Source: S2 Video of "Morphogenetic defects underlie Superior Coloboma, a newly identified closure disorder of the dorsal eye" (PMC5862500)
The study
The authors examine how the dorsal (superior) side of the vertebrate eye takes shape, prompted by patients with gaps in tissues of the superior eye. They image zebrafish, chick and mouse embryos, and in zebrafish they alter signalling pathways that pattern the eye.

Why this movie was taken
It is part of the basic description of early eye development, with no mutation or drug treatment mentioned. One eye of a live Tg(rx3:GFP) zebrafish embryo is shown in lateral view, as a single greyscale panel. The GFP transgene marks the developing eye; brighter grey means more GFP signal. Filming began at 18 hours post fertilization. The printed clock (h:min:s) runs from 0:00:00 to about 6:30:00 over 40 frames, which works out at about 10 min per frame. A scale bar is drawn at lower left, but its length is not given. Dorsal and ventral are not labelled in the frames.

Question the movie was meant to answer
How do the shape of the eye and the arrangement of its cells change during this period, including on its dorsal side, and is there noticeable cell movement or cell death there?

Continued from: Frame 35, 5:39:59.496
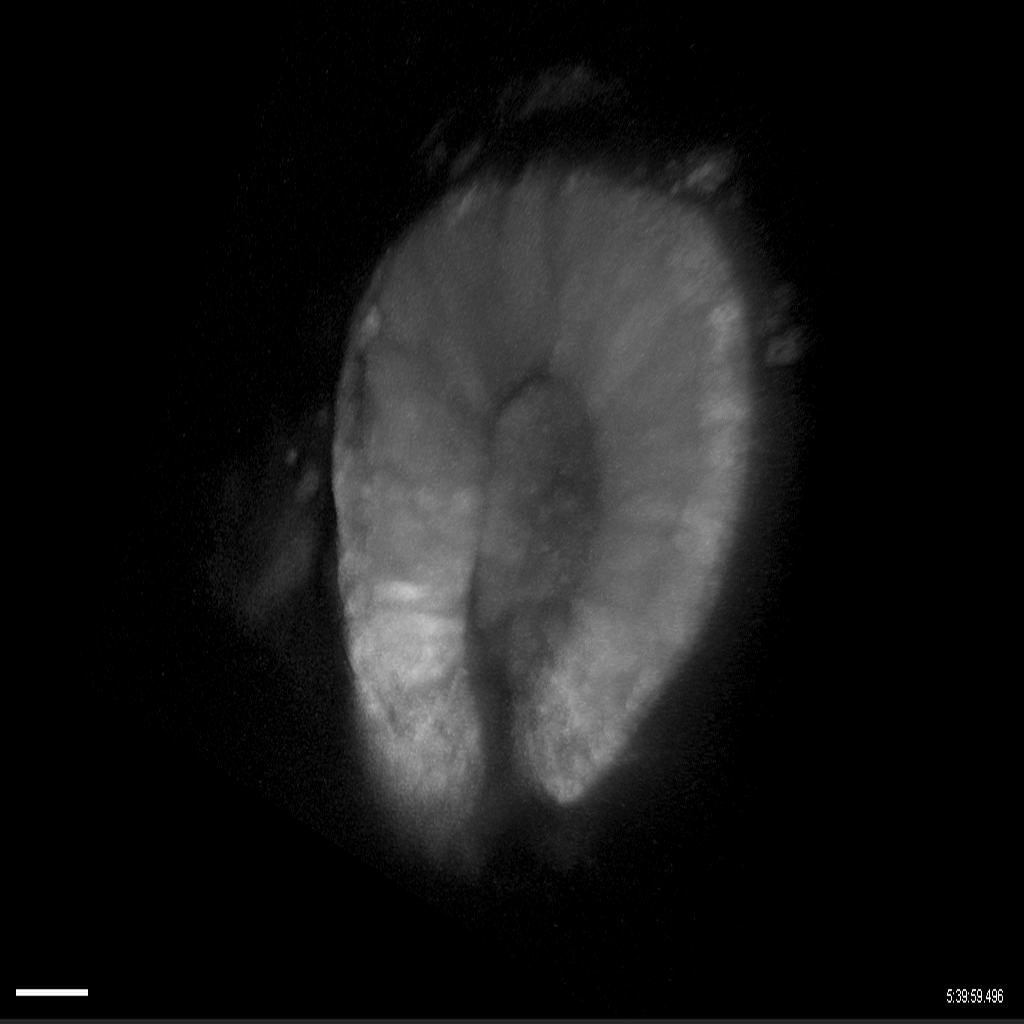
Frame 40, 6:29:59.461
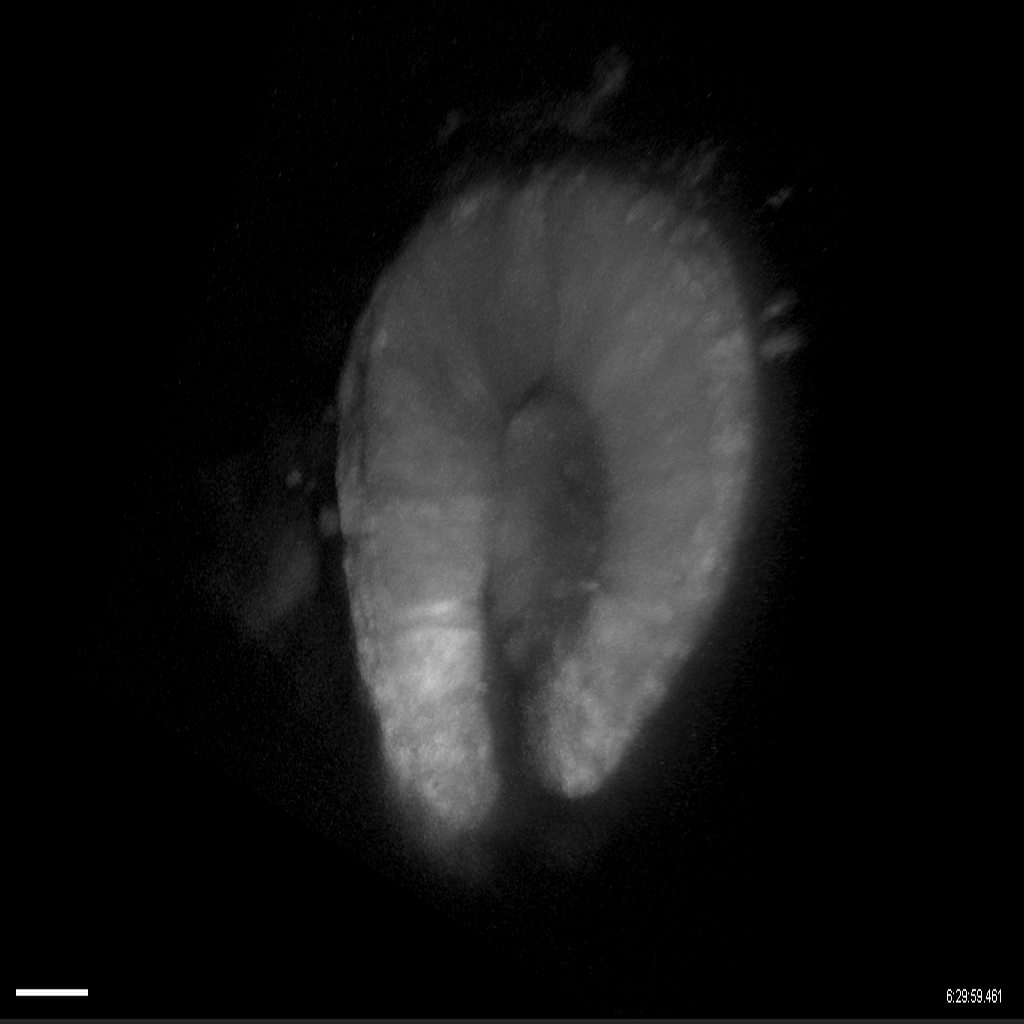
The retinal progenitors now largely hold their horseshoe shape and refine it: the ventral lobes stay separate, and the fissure remains about equally narrow, with no fusion. The long stream in the lobe away from the slit has almost stopped, as expected if rim flow is ending. In the lobe on the once-notched side, cells slide a short way ventrally and toward the fissure, and its tip becomes crisper and rounder, mainly from 6:10. These cells may be settling into a compact fissure margin.

At the dorsal end, the outline becomes more evenly rounded. The dark radial line softens only at its outer end after 6:10; it persists across the middle of the epithelium down to a small peak at the cup's edge. A groove that is becoming shallower or wider at its outer end would fit, so this does not show closure. No dorsal stream of cells or cluster of dying fragments accompanies the change, so local reshaping is more likely than migration or death within the retina.

Along the once-notched margin, the thin outer layer is separated by a longer, finer seam, consistent with spreading pigment epithelium. Outside, dorsal GFP-positive cells elongate and disperse, supporting motile mesenchyme.

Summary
Optic cup formation turns a flattened sheet of retinal progenitors into a cup. In other zebrafish work, basal constriction bends the lens-facing neuroepithelium while cells flow into it around the rim, and the remaining outer cells flatten into pigment epithelium. Here the eye starts as a long oval with a side notch and uneven, rounded cells toward its ventral end (0:00). It becomes shorter and slightly broader, and the notch sharpens by 1:30, then is almost level by 3:10. From about 0:40, cells in the ventral half stream as a sheet toward the centre, roughly one scale-bar length every 100 minutes until 4:00, then slow and almost stop after 5:20. A dark slit, probably the border between retina and forming lens, appears at about 2:30 and lengthens by 3:10. An opening, probably the optic fissure, clears ventrally by about 4:00. By 4:50 the retina is a horseshoe of radially aligned cells around a dimmer oval, probably the lens. From then to 6:30 the ventral lobes draw slightly closer without fusing, and a thin outer layer, possibly pigment epithelium, spreads along one flank.

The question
The movie answers much of the question. The eye changes from an oval to a fissured horseshoe, and its cells become radially aligned (0:00, 3:10, 4:50, 6:30). Cell movement is large and directed ventrally but small dorsally, where cells first shift sideways together with the outline and then barely move. This matches tracking in other zebrafish eyes, where dorsal-ventral movement is strongest in the ventral area (PMC4337729). Dorsally, one dark radial line strengthens by 4:00, sharpens from about 5:10, and ends at a small peak in the cup's edge. After 6:10 only its outer end softens. Aligned cell borders could look similar, but its fixed place opposite the fissure matches the superior ocular sulcus in the study's older rx3:GFP eyes, so a narrow groove is likely. I saw no directed cell stream or cluster of dying fragments in the dorsal retina; bright specks are few and mostly near the fissure. Without single-cell tracking or a death marker, the movie cannot exclude small rearrangements or sparse death. Dorsal is also my inference from the fissure.

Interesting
First, the retina dims overall, but the ventral lobes stay brighter, and one has a sharp step in GFP across its epithelium (4:50, 6:30). The step could mark later-arriving cells or regional rx3 regulation. The pattern is clear but its cause uncertain, since bleaching, depth or image stitching could contribute. Photoconverting rim cells and comparing rx3 transcript in fixed eyes would test this.

Second, GFP-positive cells outside the eye change position and shape, especially around the dorsal end (3:10 to 6:30). They may be neural crest, or cells that left the eye field. Motility is likely, identity unknown. Crossing to a sox10 reporter and tracing lineage would separate these.

Third, the two ventral lobes move differently: cells stream dorsally in one (0:40 to 5:20), but shift inward toward the cup, then ventrally, in the other (4:00 to 6:30). In other zebrafish work the nasal and temporal fissure margins have different sources (PMC6395882), which could explain this, but which lobe is nasal is unknown here, and tilt could exaggerate the difference. Tracking mosaically labelled nuclei in three dimensions would test it.

